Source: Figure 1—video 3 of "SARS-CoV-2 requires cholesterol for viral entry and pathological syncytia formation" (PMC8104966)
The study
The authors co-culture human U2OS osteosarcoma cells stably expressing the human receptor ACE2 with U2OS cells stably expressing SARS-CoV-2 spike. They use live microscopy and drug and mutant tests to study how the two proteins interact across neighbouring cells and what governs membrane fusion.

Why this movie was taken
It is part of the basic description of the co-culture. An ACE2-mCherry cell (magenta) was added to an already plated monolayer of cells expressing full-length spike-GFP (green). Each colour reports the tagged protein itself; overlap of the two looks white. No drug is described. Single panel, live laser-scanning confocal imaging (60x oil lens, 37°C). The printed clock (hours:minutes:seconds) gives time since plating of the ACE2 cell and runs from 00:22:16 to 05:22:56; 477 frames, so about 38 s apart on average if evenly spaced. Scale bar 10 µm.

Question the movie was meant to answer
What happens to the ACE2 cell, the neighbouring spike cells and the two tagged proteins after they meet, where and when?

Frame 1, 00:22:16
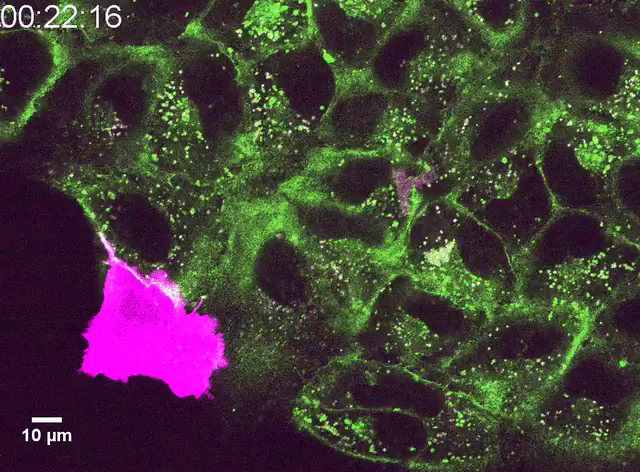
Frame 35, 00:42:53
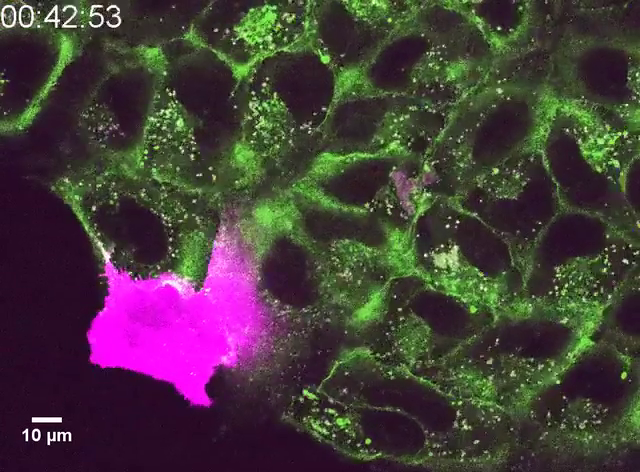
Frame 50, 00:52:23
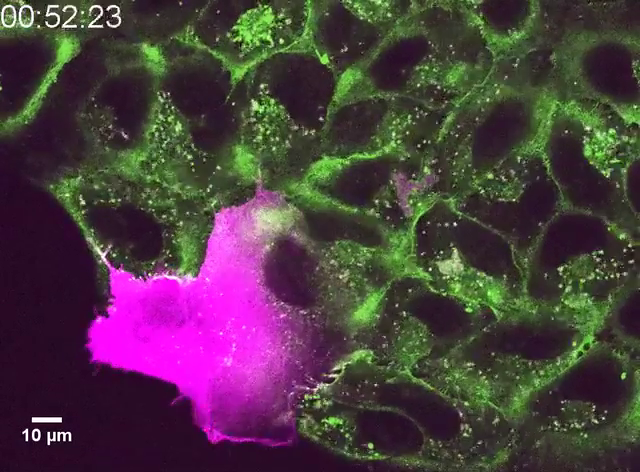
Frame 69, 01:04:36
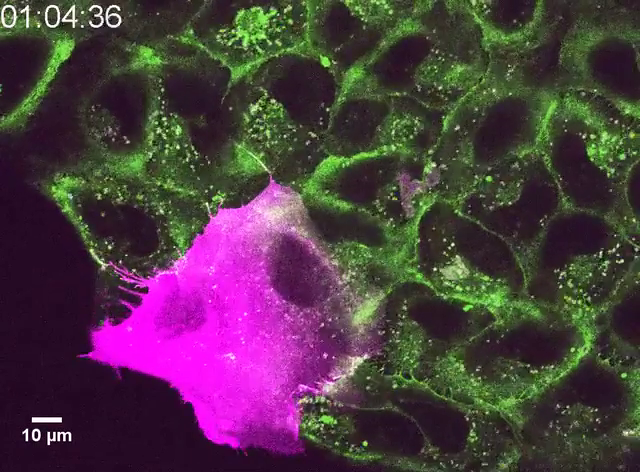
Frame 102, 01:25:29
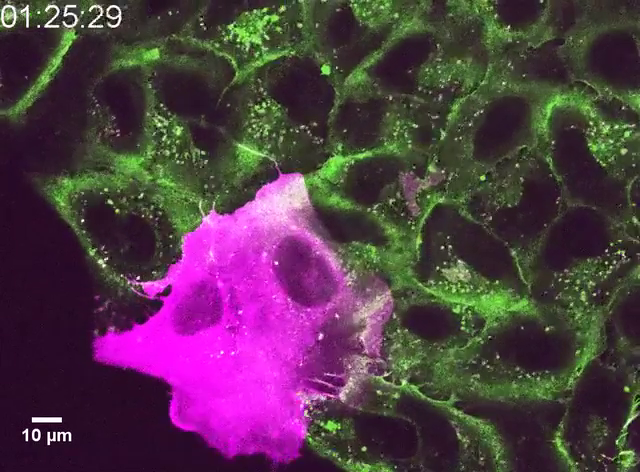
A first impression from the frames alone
The strongest early ACE2–spike overlap fuses last, while a thin protrusion fuses first. Seen: in the first frame the brightest and longest ACE2–spike overlap lies along the upper-left spike cell. The first recipient is met mainly by a short protrusion with a little overlap at its tip. ACE2 floods the first recipient by frame 28, whereas the upper-left cell excludes ACE2 until about frames 368–395, despite continued edge or tether contact. Known: spike must be cleaved and then refold after binding ACE2, so binding and fusion can be separated. Inference: the amount of accumulated complex does not predict fusion here. A curved, actin-driven tip may favour pore opening, or a broad plaque may hold spike that is unprimed, already spent or under tension. One pair of cells cannot separate geometry from differences in spike level or cleavage.

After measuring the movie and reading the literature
Largest spike–ACE2 contact fused hours after smallest
In one movie, one spike cell with the largest early patch of bound receptor took almost four hours longer to fuse than one neighbour touched by a thin finger, but with one cell of each kind, and other fingers in the movie slow or not fusing, the cause cannot be told.

The needed test, scoring many contacts for overlap and delay with cleaved spike measured per cell, cannot be run on these movies. The comparison is one plaque cell against one finger cell.

The first reader's contrast is real. In frames 1-22 the upper-left cell carried 1,076-1,394 overlap pixels and the finger on the first recipient 36-76, at equal spike brightness per pixel. Receptor entered the first recipient at about 00:36 where the finger lay, and reached that cell's own broad edge later. A clear step of receptor entered the upper-left cell at about 04:14-04:19. A whole-cell average crept up earlier, from about frame 310, so this onset is uncertain.

The description needs correcting. The first recipient also had a broad contact. The upper-left cell was not the last to fuse. By eye its plaque was pulled into fibres from about frame 58, leaving a tether, and receptor later entered at a rebuilt lower contact. My automated border count did not show that loss, because other borders entered its window.

Does a finger help? Evidence runs both ways. None of four broad overlap borders opened as early as the finger, and the right and bottom ones were bright for about half an hour or more first. Yet of three followed fingers or tethers only one fused early. The top cell's tether lasted over 80 minutes and fused after withdrawal; the upper-left tether shortened without fusion. Video 1 fingers did not fuse.

What is seen is that large early overlap was not sufficient for prompt fusion in this one cell. Why is untested. Contact history is my preferred account at about 40%, but the plaque failed to fuse for about 30 minutes while intact, and a broad dim border also failed for over an hour. Differences in spike state and plain chance are each about 25%, finger geometry about 10%.

The source paper already shows the finger fusion as Fig 1H and the top tether as Fig 1I. It says delays vary and that retraction usually, not always, precedes pore widening, and shows mutant contacts that do not fuse. I did not find the slow plaque discussed. The nearest other opened work reports large receptor clusters promoting fusion and affinity rising with fusion, which weighs against an inhibitory plaque. This is a single new instance of a known separation between binding and fusion, of low interest alone.

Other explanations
1. Cell-intrinsic difference (spike cleavage, spent spike, endocytosis), about 25%. For: white puncta build up in UL and border GFP falls. Against: GFP near the border was not low in UL (110 in the wedge; 55-57 elsewhere; R1 54-100). Total GFP is not cleaved surface spike; untested.
2. Chance waiting time, about 25%. Cannot be rejected with one cell of each kind.
3. Finger geometry favours fusion, about 10%. For: R1 opened at the finger, not at its broad edge; none of 4 broad overlap borders (UL, R1 edge, right/lower-right group, bottom cell) opened as early as the finger, and the right and bottom ones were bright for about 30 min or more first. Against: of 3 followed finger or tether contacts in this movie, 1 (R1) fused early, 1 (R5) fused only after more than 80 min and after tether withdrawal, and 1 (UL) shortened without fusion; video 1 fingers did not fuse.
4. Finger retraction triggers fusion (the authors' account): R1, R5 and video 2 fit; UL's tether does not (3 of 4). It explains R1's timing but not UL's delay.
5. Size ranking false through optical overlay or saturation: about 10%, judged separately; GFP itself is concentrated at that border.

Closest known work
Nearest: the source paper, PMC8104966 (opened): same movie, same finger fusion, variable delay, non-fusing mutant synapses. Left as new: only that 1 wild-type cell with the largest early overlap fused hours after its neighbour. PMC10507024 (opened, keyword passages): ACE2 super-clusters of 10-20 um precede and promote fusion; it differs in reporting no large slow plaque beside a small fast tip in the passages read, and it weighs against reading large clusters as inhibitory. PMC10558659 (opened, keyword passages): affinity correlates positively with fusion, against the idea that more binding does not help; wrong membrane spacing inhibits fusion. Abstracts only: PMC8740742 (ACE2 primes S2' cleavage), PMC7244324 (actin-driven p14 fusion), PMC6950393 and PMC3970140 (HIV synapses where fusion is repressed).

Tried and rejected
Automated contact-loss measure: came out against contact loss, so the loss rests on viewing. Pore at R1's broad edge: rejected, ACE2 arrives there later. Denser complex at the tip: rejected. Retraction as sufficient trigger: not supported by UL's tether. 'UL fuses last': rejected. The R5 tether GFP percentile included neighbouring bright GFP and was not used. The ROI at UL bottom (310,140) began inside the ACE2 cell (121-216) and was not used for onset. Duplicate frames: none.

